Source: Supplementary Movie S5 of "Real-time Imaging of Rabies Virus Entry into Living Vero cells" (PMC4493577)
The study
The authors label particles of a live attenuated rabies vaccine strain, SRV9, with a fluorescent dye and follow single particles in living cultured Vero cells by time-lapse confocal microscopy.

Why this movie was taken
It is one of the single-virus tracking recordings, and corresponds to Figure 5. No drug treatment is mentioned for it. Red is Cy5, a dye attached covalently to the virus surface glycoprotein; very small scattered red specks may be detector noise. The grey image appears to be transmitted light, showing the cells; no green membrane dye is mentioned for this movie or seen in the frames supplied. Single panel, with black bands at the sides. Imaging was done 10 min after the virus was added, at 10 s per frame; with 10 frames this is about 90 s. No clock, scale bar, arrow or outline is visible in the frames supplied. Experiments were at 37 °C unless otherwise stated.

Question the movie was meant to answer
Do the labelled virus particles change position relative to the cell over this time, and if so, how and where?

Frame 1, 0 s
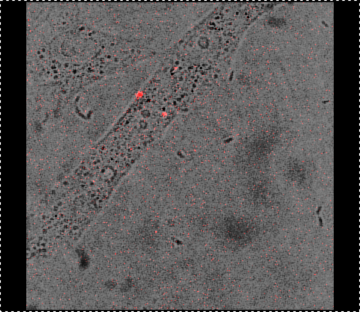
Rabies virus particles are meeting a living Vero cell some 10 min after being added, early enough for some to be still attached to the surface and others already taken in. Each SRV9 particle is an enveloped, bullet-shaped rhabdovirus whose glycoprotein G binds receptors on the host. In other work, rabies virus enters largely through partly clathrin-coated pits that need actin to close [PMC4963122, PMC12282144]; microtubule motors then carry the endosomes, and acidification triggers G to fuse the viral and endosomal membranes. Because Cy5 is bound to G, it follows the envelope protein and cannot by itself report release of the genome.

The main host is a long, narrow cell crowded with granules and larger ring-like vesicles, its flanks drawn straight as in a spread, adherent cell; a neighbour has a rounded outline, probably its nucleus, ringed by granules. Three Cy5 spots stand out from the speckle. The brightest sits on the long cell's margin, as expected for virus held at the plasma membrane, and is probably several particles or a clump. Two fainter ones overlie the granular cytoplasm, one nearer the opposite margin. Without a membrane marker, these could be inside endosomes or on the upper surface. This same image is used again elsewhere in the file, so it introduces the cell but is not a dependable starting point for movement.

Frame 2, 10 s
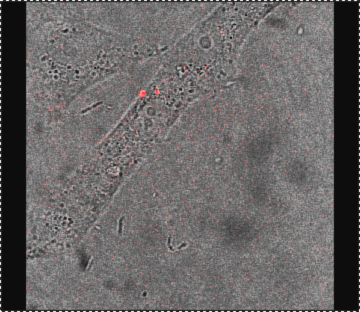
The host cell holds its brightest virus cluster on one margin, while a second, smaller virus signal lies in the cytoplasm close by. The companion has about half the cluster's Cy5 signal and lies about a quarter of the way across toward the opposite flank, somewhat farther along the long axis. It could be one virion or a few, inside an endosome or on the upper surface; the dye does not distinguish these.

No virus movement can be claimed for this step. The opening image is not a true view from 10 s earlier but repeats an exposure used elsewhere in the file, so the apparent jump of the fainter spot from near the far margin, and the simultaneous change in the granules and cell position, do not show an endosome crossing the cell. This view is therefore the firmer starting point: one clump at the margin, one smaller signal beside it, and no distinct spot near the far margin. A small Cy5 signal also stands out among the granules farther up the cell, but it cannot be matched to the upper spot of the opening image.

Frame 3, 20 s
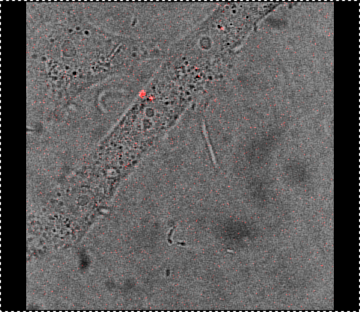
A virus-bearing structure is moving through the host cell while the cluster at the margin stays anchored. The fainter Cy5 spot has moved about one ring-vesicle diameter, almost exactly along the cell's long axis, until it lies directly inward of the cluster. The gap between them narrows by roughly a third, but the spot runs parallel to the margin and hardly approaches the plasma membrane. The nearby ring-like vesicles shifted by only about a quarter as much, so drift of the cell cannot account for the step.

Travel along the long axis is what an endosome on microtubules might do, since in elongated cells these filaments often lie lengthwise, though none are labelled here. A jostled endosome or a virion sliding on the upper surface would look the same after a single step. The spot's Cy5 signal is unchanged, which supports its being the same particle. Granules have also rearranged, and the small Cy5 signals among those farther up the cell are too weak to track.

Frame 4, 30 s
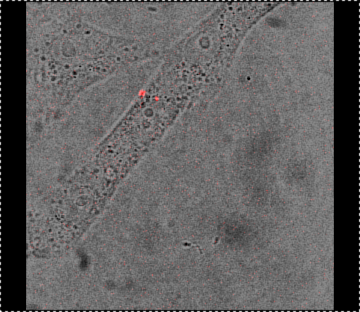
The mobile virus-bearing structure has turned inward and is leaving the margin for the middle of the host cell, while the cluster there stays anchored. The fainter Cy5 spot moved a little over half a ring-vesicle diameter, partly across the cell and partly back along its long axis, so its gap from the cluster widened by more than half. The cluster and the nearest ring-like vesicle barely shifted, so the spot moved relative to the cell.

Its distance from the cluster is about what it was at 10 s, but it has not retraced its path: it is now deeper in the cell and less far along it. A change of track fits an endosome passing between microtubules or pulled by opposing motors, but so do random jostling among the crowded granules and a loosely held virion on the upper surface. Steps sampled every 10 s cannot separate these.

The small Cy5 signals among granules farther up the cell are no longer distinct. They were either noise or particles that left focus, so their loss is not evidence of fusion.

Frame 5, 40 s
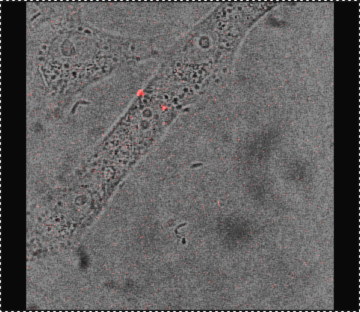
The virus-bearing structure continues away from the anchored cluster and makes a longer run across the host cell. The fainter Cy5 spot has gone from about one-third to about two-thirds of the way toward the opposite margin, nearly doubling its gap from the cluster. The cluster and the nearest ring-like vesicles shifted only slightly, so drift of the cell cannot explain it.

Two successive steps carry the spot across the cell, the second more than twice the first, which fits directed transport better than random jostling. If the cell is 10–20 µm wide here, the net speed is probably a few tenths of a µm per second, plausible for an endosome hauled along microtubules. Only one such spot is visible, with similar peak brightness before and after, and its former place beside the cluster is empty, so a single particle is the simplest reading. A virion sliding on the upper surface remains possible, and so does a swap between particles, since the spot looks more irregular and nearby granules have changed focus. The large cluster still shows no sign of entering.

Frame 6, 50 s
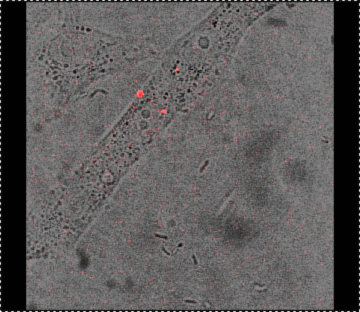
The virus-bearing structure has all but stopped after its run across the host cell. The fainter Cy5 spot keeps nearly the same gap from the anchored cluster; allowing for the small drift of the neighbouring ring-like vesicle, it moved only about a third of a vesicle diameter, far less than in the previous step. A run followed by a pause fits an endosome whose motors have detached, stalled or met an obstacle among the crowded granules; in other work, rabies virus carried along sensory axons also moves in a stop-and-go manner [PMC4148448]. A virion on the upper surface that has become held there would look similar. The spot is also more compact, but many granules have changed focus, so this says little about its cargo.

Farther up the cell, a distinct Cy5 spot has appeared beside dark granules. It is probably a particle returning to the focal plane, since nothing stood out there 10 s ago, though a particle moving in from above or below would look alike. Fainter flecks near the cluster are unreliable because background speckle has risen. The cluster still shows no sign of entering.

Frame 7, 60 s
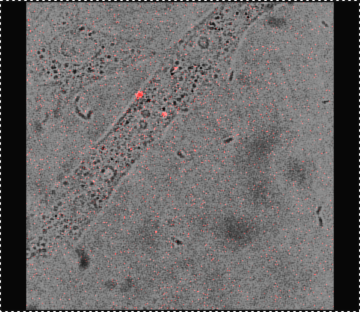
The virus-bearing structure lies close to where it paused, and this view cannot show that it is creeping. The fainter Cy5 spot is about a third of a ring-vesicle diameter from its last position, slightly nearer the opposite margin, while the nearest ring-like vesicle hardly differs. However, this is the very exposure that also opened the file, so its true place in the sequence is doubtful and the offset should not be turned into a speed or direction of travel. What is secure is its location: about seven-tenths of the way across the cell from the cluster, within the same patch of granules. An endosome confined there or a virion held on the upper surface would both fit. The spot looks a little smaller, but granules have sharpened as focus changed, so this is not evidence of fusion or lost virus.

The Cy5 spot farther up the cell is again beside dark granules, so it is probably a real particle rather than noise, perhaps in a tethered endosome or bound at the surface. The marginal cluster also keeps its place on the cell edge.

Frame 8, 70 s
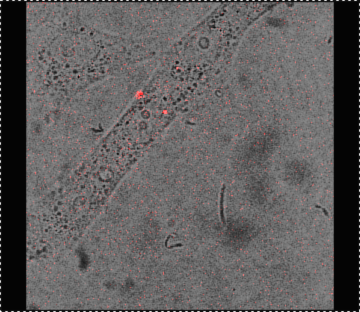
The virus-bearing structure remains confined where it paused. The fainter Cy5 spot lies about a third of a ring-vesicle diameter from its place in the preceding image, mostly along the cell's long axis, but only about a sixth of a diameter from its place at 50 s, which is the sounder comparison because the 60 s image may be out of sequence. Its gap from the cluster is nearly unchanged. Such small displacements give no sign of another run. They fit an endosome confined among the granules and nudged by them, or a surface virion held loosely; slow motor movement is not excluded.

Farther up the cell, the Cy5 spot remains beside the dark granules but is slightly weaker. The granules have changed focus, so this is probably not loss of virus. The marginal cluster stays on the cell edge; its more ragged outline, without displacement inward, is not evidence of entry or break-up.

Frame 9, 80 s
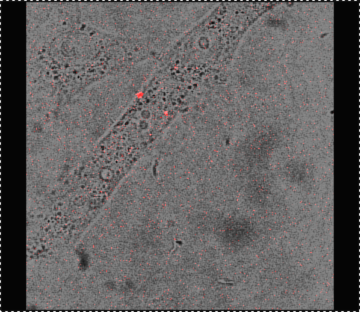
The virus-bearing structure is now nearly stationary in the host cytoplasm, close to the margin opposite the anchored cluster. The fainter Cy5 spot shifted only about a fifth of a ring-vesicle diameter farther from the cluster, while the nearest vesicle stayed in place. That is less than the spot's own width and barely above the uncertainty in locating it, so it is not evidence of a new directed run. Since 50 s the steps have been short and varied in direction. An endosome confined among granules or resting between motor-driven runs could behave this way, as could a virion held on the upper surface.

The cluster keeps its place on the cell edge and is compact again, so its ragged outline at 70 s was probably noise or focus rather than break-up. Farther up the cell, a weak Cy5 spot persists beside the dark granules, also nearly immobile. The rods in the medium, by contrast, have rearranged completely, so the cell is probably holding all three signals.

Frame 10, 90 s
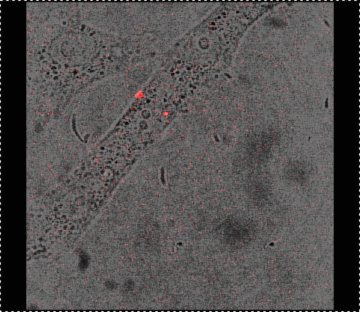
The virus-bearing structure has come to rest in the host cytoplasm: the fainter Cy5 spot keeps its place beside the nearest ring-like vesicle, with any shift too small to distinguish from noise. The cluster also remains on the opposite cell margin, with no sign of entry.

Farther up the cell, the weak Cy5 spot is no longer distinct beside its dark granules. The granules have changed focus, so it probably left the focal plane, though detachment, movement or noise is possible. My 80 s suggestion that the cell holds all three signals is therefore secure only for the other two.

From 10 s onward, then, one cluster stayed anchored while a smaller signal, if it is the same particle throughout, moved along the cell, turned, ran toward the far margin by 40 s and became confined there. Its Cy5 signal stayed similar and no second spot like it appeared, which favours one particle. That stop-and-go pattern fits endosomal transport, but without a membrane or endosome marker, surface movement remains possible, and fusion or genome release cannot be judged.

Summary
Rabies virus particles engage their host through glycoprotein G. In other work, endocytosis through partly clathrin-coated pits and motor-driven endosome transport follow [PMC4963122]. Here, about 10 min after virus addition, the brightest Cy5 cluster stayed on one margin of a long Vero cell throughout. A fainter spot lay beside it at 10 s, moved along the cell parallel to that margin by 20 s, turned inward by 30 s, and crossed to about two-thirds of the cell's width by 40 s. From 50 to 90 s it made only small movements there.

The first image is the same exposure as the one at 60 s. The jump from 0 to 10 s is therefore not an event, and the likeness between the first image and those after 50 s does not show particles returning. The granule pattern suggests the repeated image belongs near the end of the series, so 60 s is also an uncertain position. Neither entry nor fusion is demonstrated.

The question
Yes for one virus signal, no for another. The marginal cluster keeps its place on the cell edge; it shifts slightly between 10 and 50 s as the cell itself shifts, the ring-like vesicles moving the same way. The fainter spot changes position within the cell: from 10 to 50 s it moves about two-fifths of the cell's width toward the far margin, in steps of up to about one and a half ring-vesicle diameters, well beyond the vesicles' drift. It then stays within about a third of a vesicle diameter per step. Similar Cy5 signal, and no second spot like it in any frame, make one particle the simplest reading, although focus changes and 10 s gaps leave a swap possible. A weaker upper-cell spot, seen from 50 to 80 s, shows no clear movement. Without a membrane marker or depth information, the movie cannot place any of them in an endosome or on the surface.

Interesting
First, the mobile signal moves, turns, runs and parks. If the cell is 10–20 µm wide, its fastest step is a few tenths of a µm per second, slower than the mean of rabies virus in sensory axons (about 0.9 µm/s [PMC4148448]) but faster than a coronavirus on microtubules in Vero cells (about 0.03–0.1 µm/s [PMC6362069]). I am moderately confident it is endosomal transport; faster imaging with labelled tubulin and Rab5 or Rab7, with and without nocodazole, would test it.

Second, the bright cluster shows no inward movement. It may be an aggregate too large for ready clathrin uptake, or entry may simply be slower than this movie. The immobility is clear, the cause a guess; longer imaging with labelled clathrin and actin, plus correlative electron microscopy of the cluster, would test it.

Third, rods in the medium keep changing position and orientation, some bent or joined end to end. They are probably bacteria, perhaps motile, although flow could move them. Contamination might alter host physiology and uptake. I am fairly unsure of their identity; culture, 16S sequencing, DNA staining and virus-free controls would settle it.

